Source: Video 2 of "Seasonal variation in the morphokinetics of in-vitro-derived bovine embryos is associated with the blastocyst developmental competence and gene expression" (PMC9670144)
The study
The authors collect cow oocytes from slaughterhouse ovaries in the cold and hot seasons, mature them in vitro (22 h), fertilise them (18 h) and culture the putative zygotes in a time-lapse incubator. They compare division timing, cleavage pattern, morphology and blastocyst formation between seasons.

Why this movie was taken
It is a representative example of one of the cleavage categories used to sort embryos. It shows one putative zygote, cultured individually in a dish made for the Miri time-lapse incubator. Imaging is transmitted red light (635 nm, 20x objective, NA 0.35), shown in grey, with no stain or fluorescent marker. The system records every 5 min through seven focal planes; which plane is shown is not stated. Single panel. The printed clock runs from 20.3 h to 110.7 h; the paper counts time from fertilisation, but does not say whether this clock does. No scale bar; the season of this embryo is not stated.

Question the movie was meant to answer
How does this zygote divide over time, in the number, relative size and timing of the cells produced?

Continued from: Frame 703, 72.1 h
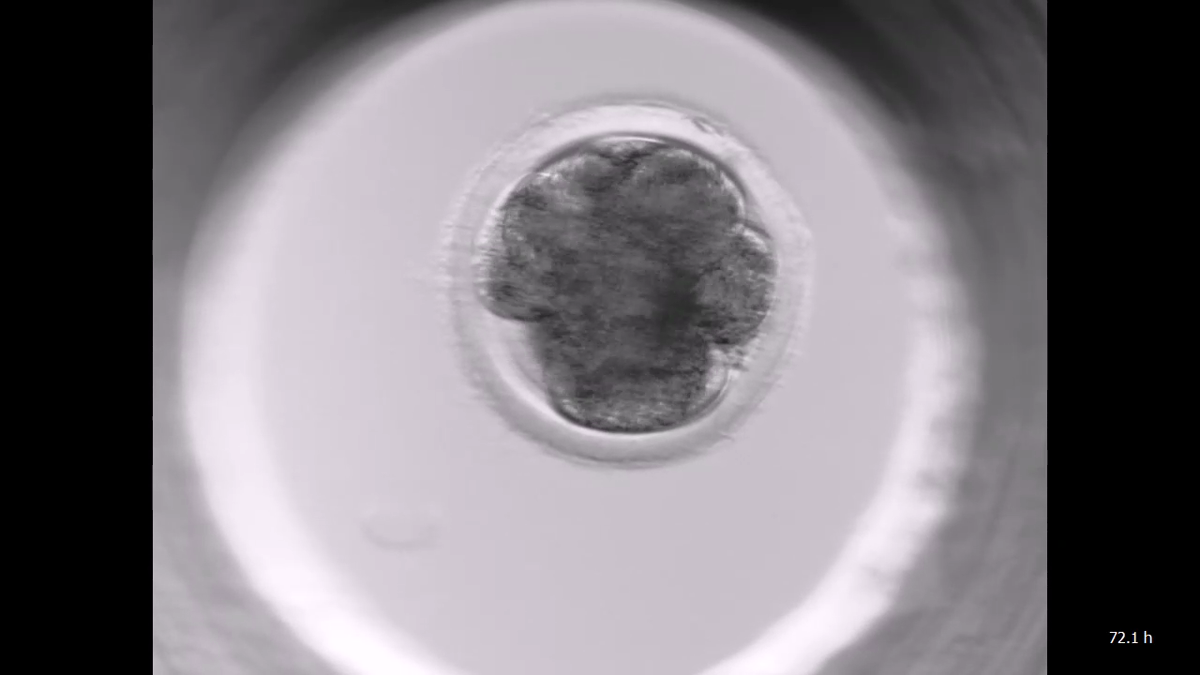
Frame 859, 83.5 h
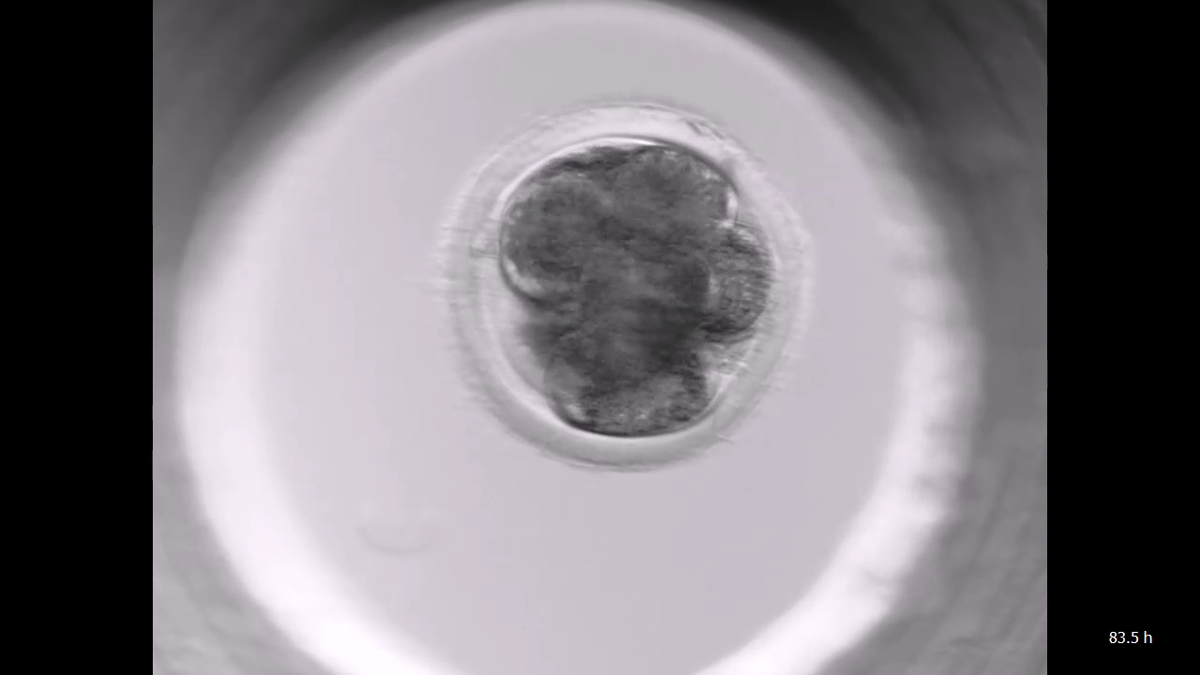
The cell lobe at the old cleft empties and retracts from the zona, while the rest of the embryo stays in its long pause. The change begins abruptly: between 75.8 and 76.1 h the lobe's dark granules disappear, leaving a pale, membrane-bound wedge outside the shoulder's rounded edge. The wedge then narrows by about 77.8 h to a point that meets a fine line in the coat. The point is still there at 79.7 h, and by 81.5 h the cell has a smooth, convex edge with a clear pocket beneath it, while a short stub stays in the zona. A local hold on the coat, perhaps at an old cumulus-projection track, probably gave way under cortical actomyosin tension; rotation could add to this.

One contour now replaces lobe and shoulder. The lobe may have been a projection whose organelles were drawn back into the larger cell, or a separate cell that rolled out of this plane. Rounding with a cleared cortex could precede mitosis, but no furrow follows by 83.5 h. Blurred dark material below the cleft may be a deeper cell or fragments.

About 37 h without a clear new cleavage does not by itself favour arrest. Bovine embryos that became blastocysts paused for 41.5 ± 5.9 h in the fourth cycle in one study (PMC3348877) and about 45 h after the third division in another (PMC10036495). Hidden divisions also remain possible. My estimate stays at six or more cells.

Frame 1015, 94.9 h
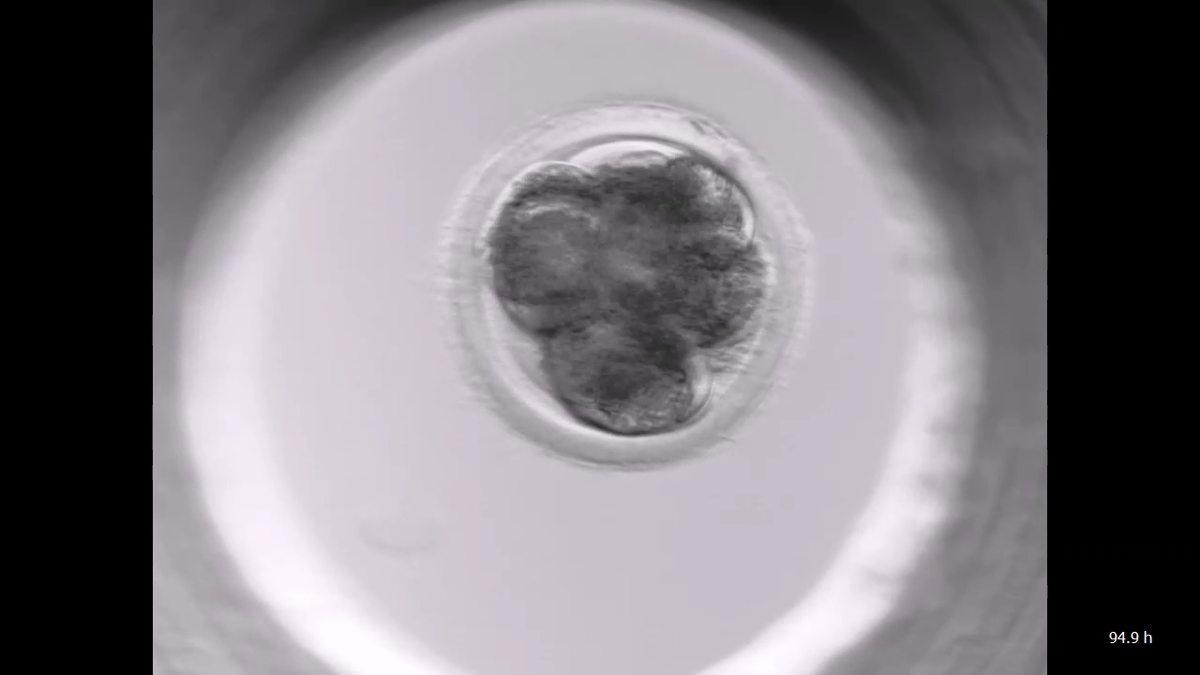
The embryo ends its long pause abruptly, probably by starting a fourth round of cleavage. Its outline barely changes until 91.6 h, although a pale curved border becomes clearer inside the rounded upper blastomere from about 90 h. By 91.9 h, within about 15 minutes, a deep notch has opened between this cell and its neighbour under the zona, and both have pulled their shoulders away from the coat. The neighbour keeps only its crown against the zona, with clear pockets on its flanks. At about 94.6 h the crown drops too, leaving a clear space crossed by faint curved edges, so part of it is probably lipid-poor cytoplasm rather than perivitelline fluid. By 94.9 h a rounded, clear-edged lobe stands out beside it, and a smooth clear bulge has grown on the lowest blastomere. Cortical contraction is probably acting in several cells.

The quiet phase lasted about 46 h from the last borders of the third round, matching the lag of about 41 to 45 h seen in bovine embryos that reach blastocyst (PMC3348877, PMC10036495). In cattle this lag coincides with major genome activation, but resumed cleavage does not prove that activation succeeded. Sliding, or blebbing in a failing embryo, could mimic part of this. The internal arc may mark overlapping daughters; eight or more cells is plausible, but their number and equality remain unresolved. The deepening notches argue against compaction.

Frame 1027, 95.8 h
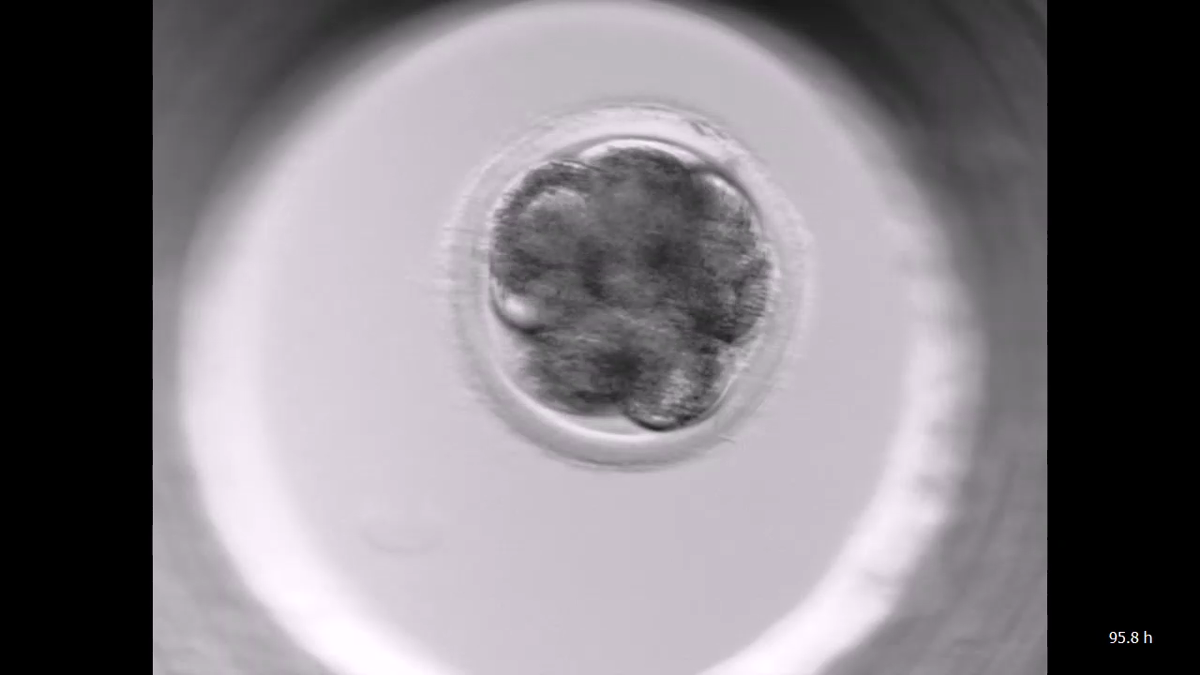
The embryo's fourth round of cleavage gains support, because the lowest blastomere now appears to divide. By 95.1 h a notch cuts into its zona-facing side and a curved border sets off the part that carried the clear bulge. By 95.4 h two rounded lobes sit side by side, and both persist to 95.8 h. A furrow within about 15 minutes fits actomyosin cytokinesis, and the earlier bulge was probably lipid-poor cortex at a dividing cell rather than failing-cell blebbing. However, a second contour already overlapped this side beforehand, so two existing cells sliding apart remains possible. The lobes look broadly similar in width, though tilt could hide inequality.

Other cells remodel together, in the fastest reshaping since the pause ended. Beneath the zona, the withdrawn cell's granular cytoplasm domes outward again by 95.4 h. The rounded upper blastomere keeps its internal arc and forms a clear, smooth-edged pocket at its lower end, perhaps cortex cleared around its own division.

Such activity in several cells argues against arrest, and it follows the first reshaping at 91.9 h by about three and a half hours, so the round is probably staggered like the earlier ones. Eight or more cells is now likelier, but overlap still prevents a count.

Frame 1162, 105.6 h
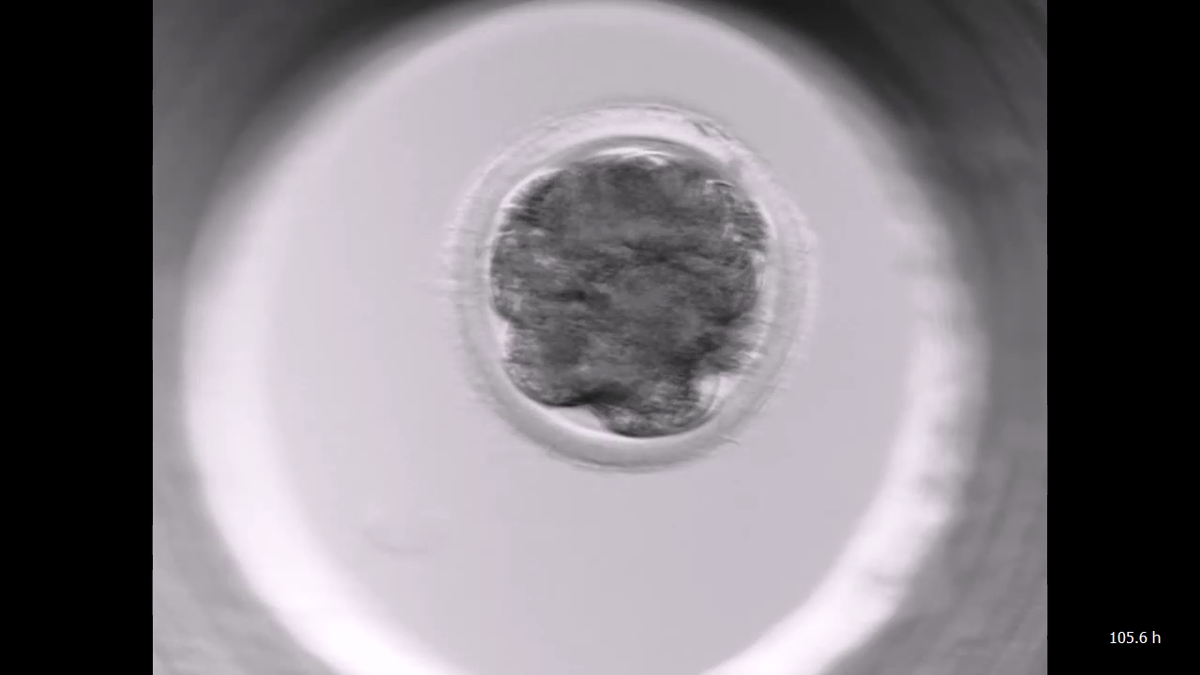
The embryo leaves its burst of fourth-round activity and its outline smooths as cells settle together. By 97.3 h granules have refilled most of the clear pocket and the arc in the rounded upper blastomere, the same post-division refilling seen after earlier rounds. The cells then stand out as separate lobes, with deep notches until about 99 h.

After that the trend reverses slowly. The upper notch beneath the zona shallows by 100.8 h and is nearly gone by 102.4 h, and by 105.6 h the upper cells share an almost continuous contour with few readable borders. Smaller daughters relaxing after division and filling the notches would produce this. A first weak compaction, in which E-cadherin contacts and cortical tension flatten cells together as in mouse embryos, is also possible. Yet the whole outline becomes only slightly smoother, no more so than early in the long pause, and in another bovine time-lapse study of synchronously cleaving embryos the median time to morula was about 113 h (PMC9604948). Compaction is therefore not established here.

The lowest lobe still protrudes, and its flanking notches deepen, which supports its being a distinct cell. Fine material in the gap beside it could be fragments. Eight or more cells stands, but blurred borders now make counting harder.

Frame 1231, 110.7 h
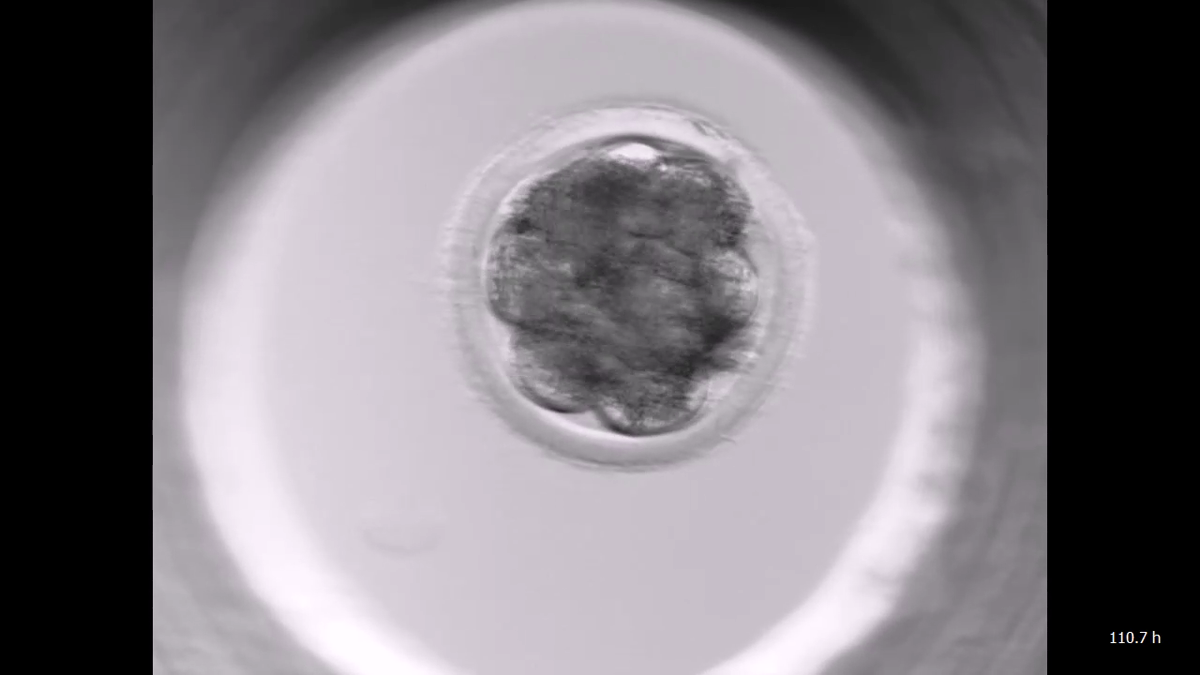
The embryo's smoothing reverses: its surface cells round up again, possibly as more of them prepare to divide. By 107.3 h a notch cuts into the flank that had been almost continuous, and by 109 h it sets off a rounded blastomere with a clear, smooth-edged cortex, which stands out fully by 110.7 h. The neighbouring upper cells draw back from the zona, the gap beneath its top widens, and the lower lobes gain crisper convex edges. Cortical tension outweighing adhesion, as in mitotic rounding, is plausible, but I see no furrow completed.

The dividing candidates could be cells still finishing a staggered fourth round, or early entrants into the fifth: in other bovine embryos that became blastocysts the fifth division came at about 119 h on average (PMC10036495). Sliding, or loosening after a brief, weak compaction, would look similar. No stable compaction is present at the end.

Overall, the movie supports a fairly even first cleavage near 26 h, a second round in which the larger cell divides first and the smaller within an hour, a third round between 43 and 46 h, and a pause of about 46 h before the fourth. More than eight cells is likely, though overlap prevents a count. No cavity has formed, but early blastocysts appeared at a median of about 130 h in synchronously cleaving bovine embryos (PMC9604948), so the outcome stays open.

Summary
A cleaving embryo divides its cytoplasm without growth, first running largely on maternal RNA and protein. This putative zygote stayed one cell until about 25 h, while granular, lipid-rich cytoplasm refilled a clear peripheral zone. Opposing furrows then appeared within about half an hour (25.9 to 26.2 h), probably cut by an actomyosin ring, and left two cells meeting at a straight contact by 29.5 h. The second round was asynchronous: the larger cell was notched by 33.9 h while the smaller was still whole, and the smaller followed at about 34.4 to 34.7 h. A third round ran from about 43 to 46 h. About 46 h without a clear new furrow followed, while the blastomeres slowly rounded. This matches the lag of about 41 to 45 h in bovine embryos that reach blastocyst (PMC3348877, PMC10036495), around genome activation, which the movie does not measure. Reshaping resumed abruptly at 91.9 h, and the lowest cell probably split at 95.1 to 95.4 h. The surface then smoothed slightly to about 105 h, but cells had rounded up again by 110.7 h. No stable compaction or blastocyst cavity was seen.

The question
The movie answers the question for the early divisions. One cell became two at about 26 h, without direct division into three or more visible cells. The smaller daughter's outline was about three quarters of the larger's in this plane at 29.5 h, and tilt could exaggerate that. The larger daughter then divided first (33.9 h), giving three cells, and the smaller probably about half an hour to an hour later. This is the asynchronous but otherwise normal pattern, two cells then three, that the authors' movie legend assigns to this embryo. Later timing is approximate: third round about 43 to 46 h, with new borders at 45.2 and 46.3 h; then the pause; then a fourth from 91.9 h. Cell numbers beyond three are inferred: probably four, at least six, then probably more than eight. A single plane and lipid-dense overlapping cells prevent exact counts and later size comparisons.

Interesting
First, clear cytoplasmic pockets opened near several presumed divisions and refilled between them. Droplet and organelle traffic may follow the cell cycle. I am moderately sure of the pattern but not of the cause, because rotation could contribute. Live imaging of lipid, mitochondria and chromosomes, with microtubule or actin inhibitors, would test it.

Second, the larger of two sister cells divided first. A larger share of cytoplasm could shorten the cycle, or the sisters could differ in DNA replication or chromosome content. One embryo cannot tell; I am fairly sure of the order and have low confidence in any cause. Comparing daughter volume with division order in many embryos, with a live chromosome marker, would test it.

Third, reshaping restarted within about 15 minutes after a pause of about 46 h, yet spread over more than three hours across the embryo. Genome activation could permit each cell to re-enter mitosis separately. I am fairly sure of the pause and restart, but not of the cause. A nuclear marker with nascent-RNA labelling, plus transcription inhibition, would show whether activation precedes restart.

